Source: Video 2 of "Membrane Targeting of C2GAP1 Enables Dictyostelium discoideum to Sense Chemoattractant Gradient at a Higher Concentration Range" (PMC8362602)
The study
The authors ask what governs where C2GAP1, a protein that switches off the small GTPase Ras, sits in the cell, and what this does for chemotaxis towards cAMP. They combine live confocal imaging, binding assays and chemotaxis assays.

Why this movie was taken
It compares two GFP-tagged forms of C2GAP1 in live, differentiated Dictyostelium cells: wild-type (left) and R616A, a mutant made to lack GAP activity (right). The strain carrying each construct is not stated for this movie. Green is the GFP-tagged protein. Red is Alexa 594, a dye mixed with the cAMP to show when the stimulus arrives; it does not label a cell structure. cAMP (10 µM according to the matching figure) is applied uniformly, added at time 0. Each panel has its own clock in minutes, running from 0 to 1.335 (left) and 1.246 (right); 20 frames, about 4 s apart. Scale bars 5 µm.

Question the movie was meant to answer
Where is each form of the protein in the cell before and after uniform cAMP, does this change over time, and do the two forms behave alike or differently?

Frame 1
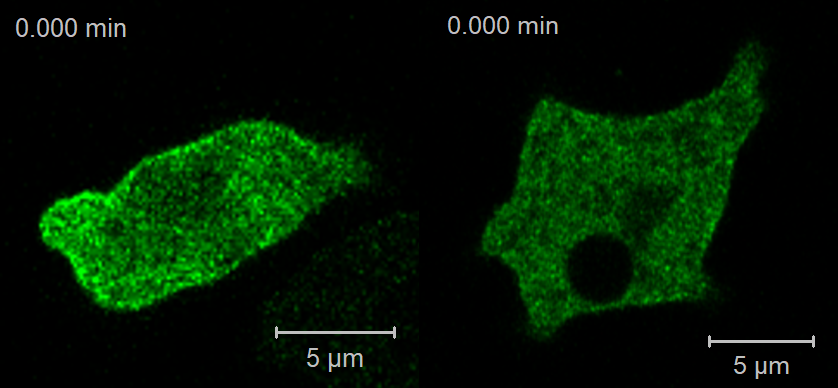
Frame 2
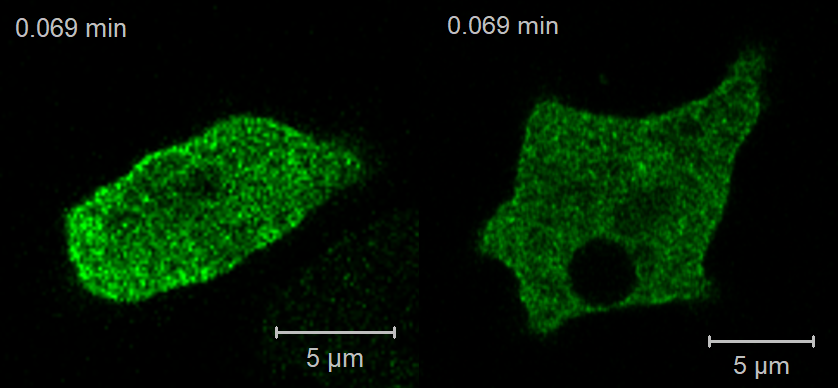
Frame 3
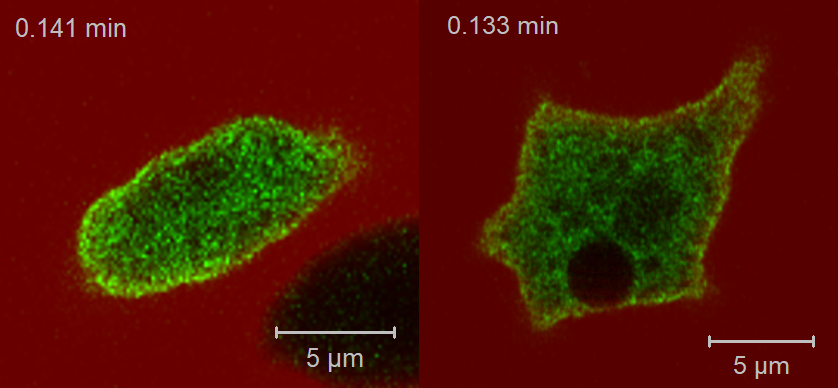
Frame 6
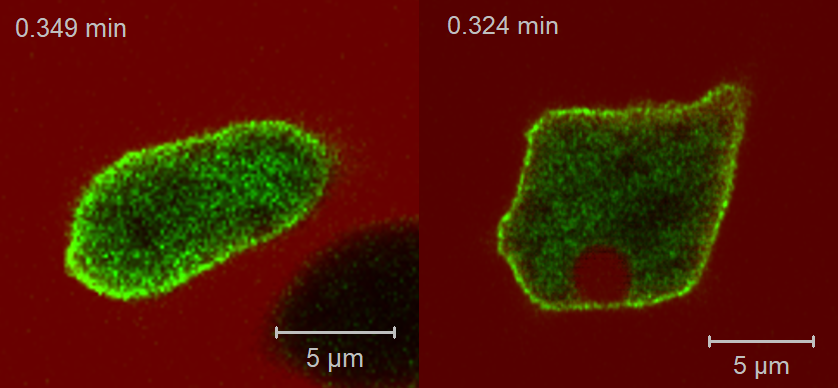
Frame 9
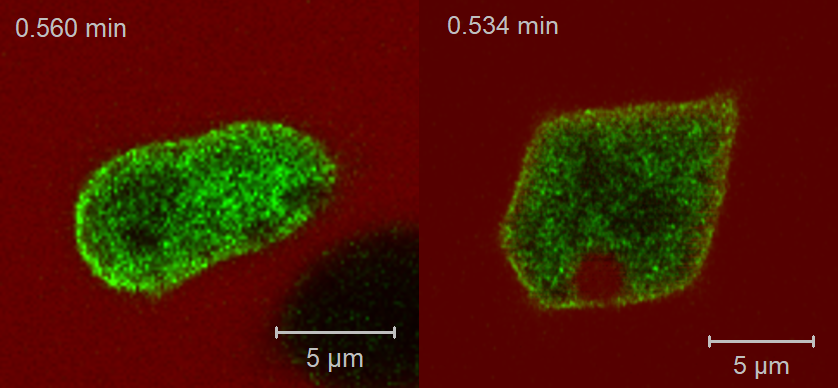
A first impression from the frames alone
R616A docks more strongly than wild-type in the first peak, yet leaves the membrane on a similar schedule. Frames: the wild-type rim peaks at about 1.9 times its cytosol (clock 0.280 min). R616A peaks at about 2.6 times a visibly depleted cytosol (0.324 min). Both are near their resting level by 0.560/0.534 min. Established: a GAP-dead protein that docked mainly on Ras-GTP would be expected to stay longer if its own activity removed its docking site. Inference: strength of docking and time of release look separable. GAP activity, or a GAP domain in a different conformation, may limit how much protein docks, while another signal sets release. Lower expression in the mutant cell, so that less protein competes for a fixed number of sites, would give the same higher ratio. Endogenous or other RasGAPs could set the timing.

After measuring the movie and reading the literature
Disabled Ras off-switch docks and releases like normal
In one cell of each kind, a Ras-inactivating protein that has lost its enzyme activity moved to the cell edge after cAMP and left again on the same schedule as the normal protein, and its apparently stronger docking was not a robust difference.

The decisive test, many c2gapA- cells at matched expression with a membrane marker, cannot be run here: this is one wild-type and one R616A cell. What can be tested is whether the pixels support the first reader's claim.

C2GAP1 switches Ras off. If it docked on active Ras and removed that site by its own activity, a GAP-dead form should dock more or stay longer. The reader saw R616A peak higher (2.6 vs 1.9 times cytosol) yet leave on time, and proposed separable control of docking and release.

The timing half stands for these two cells. Half-release is 23.5 s (WT) and 24.5 s (R616A); dwell 11.7 and 11.2 s, with an interval on the difference of about two seconds either way and frames 4 s apart.

The strength half is not robust. The panels have different magnification, the WT rim clips at 255 and background is cut to zero. In micrometre shells with clipping corrected, peaks are 2.53 and 2.64, overlapping. Over 18 settings R616A is higher in 10, tied in 2, lower in 6. Loss from the cytosol, the authors' own measure, is 22.5% and 22.7%. Integrated rim signal is not larger in R616A.

Against this, R616A rises further above its own resting rim (2.06 vs 1.67 fold), in all settings and with either the earlier or later rim as baseline. The WT rim is simply brighter outside the peak. Two WT cells in Video 1 rise 1.65- and 2.15-fold and peak at 2.16 and 2.63, so WT cells differ this much among themselves, with the caveat that this movie is coarser and one cell had latrunculin.

Cause is untested. Nothing here shows that GAP activity limits docking. Mutant dimness is not proof of low expression. Endogenous C2GAP1 may be present, as the strain is unstated. The paper points to calcium for release; in my Video 1 check the latrunculin-treated iplA- cell agreed, while the motile one lost its rim promptly, on an imperfect mask.

The paper already concludes that GAP activity is not needed for membrane targeting, and Figure 2D shows these cells with rims at 8 s and loss by 30 s, without plotting kinetics. A review reports the same for GAP-dead CAPRI, whereas an IqgC arginine-finger mutant loses recruitment. Verdict: an ordinary confirmation of equal translocation; the claimed excess is most likely cell difference and display.

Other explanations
1. R616A sits less on the resting membrane but reaches the same peak (about 10%). For: larger rise over rest in all settings. Against: two WT cells in Video 1 span the same fold range; polarised WT cell, no membrane marker.
2. Lower expression lets a larger fraction bind limited sites (about 5%). For: mutant cell is dimmer (mean about 56-63 vs 93-108). Against: depleted fraction is equal; gain and display are not stated as matched, so brightness is not expression.
3. GAP activity limits docking on Ras-GTP (about 3%). For: it would raise a GAP-dead rim, and the rise over rest is larger. Against: equal depletion and dwell; paper finds similar Ras co-IP.
4. Endogenous C2GAP1 or other RasGAPs set the timing: untested. R616A was made in c2gapA- cells for the chemotaxis test, the strain in this movie is unstated. Figure 3B shows that the first PIP3 peak ends promptly even in c2gapA- cells, so a first shut-off without C2GAP1 exists; this is compatible with timing set elsewhere, but is not a measurement of C2GAP1 release.
5. Lipid preference (R616A prefers PI(4,5)P2, WT PI(3,4,5)P3): possible, untested in these cells.

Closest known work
Nearest: PMC8362602 (source, opened): same two cells; GAP activity not required for targeting. Left over: only amplitude and timing numbers, from one cell each.
PMC9630474 (opened, passages): review by the same group; GAP-inactive CAPRI 'still translocates to the plasma membrane just as wild-type (WT) CAPRI does', and active Ras is not required. Same conclusion for a human RasGAP in neutrophil-like cells; its primary source (Xu et al. 2021 PNAS) was not found in the searches and not opened.
PMC13163001 (opened, passages): wild-type C2GAP1 peaks at about 10-15 s, dissociates by about 60 s (elsewhere: withdrawal at about 30 s), then returns. Same WT time course; R616A was not found in the passages returned.
PMC10806400 (opened, passages): arginine-finger mutant R205A of IqgC loses RasG binding and recruitment to macropinocytic cups. Opposite outcome, different GAP and site.

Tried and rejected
Pixel-defined shells favoured R616A; set aside since panels differ in scale (0.042 vs 0.047 um/px). Clipping correction raised WT only from 2.47 to 2.52, so clipping alone does not explain the reader's gap. Post-plateau depletion favours WT (35 vs 22%); not used as main number because WT cytosol ended brighter than it began. Using the post-response rim as baseline did not remove the fold difference. My first draft counted 7 order reversals; the tally is 6, with 2 ties. R616A mask lost the vacuole region in frames 18-20; fixed in a check. Videos 3-5 not opened: per their legends they show PHCrac-GFP or chemotaxis, not C2GAP1.

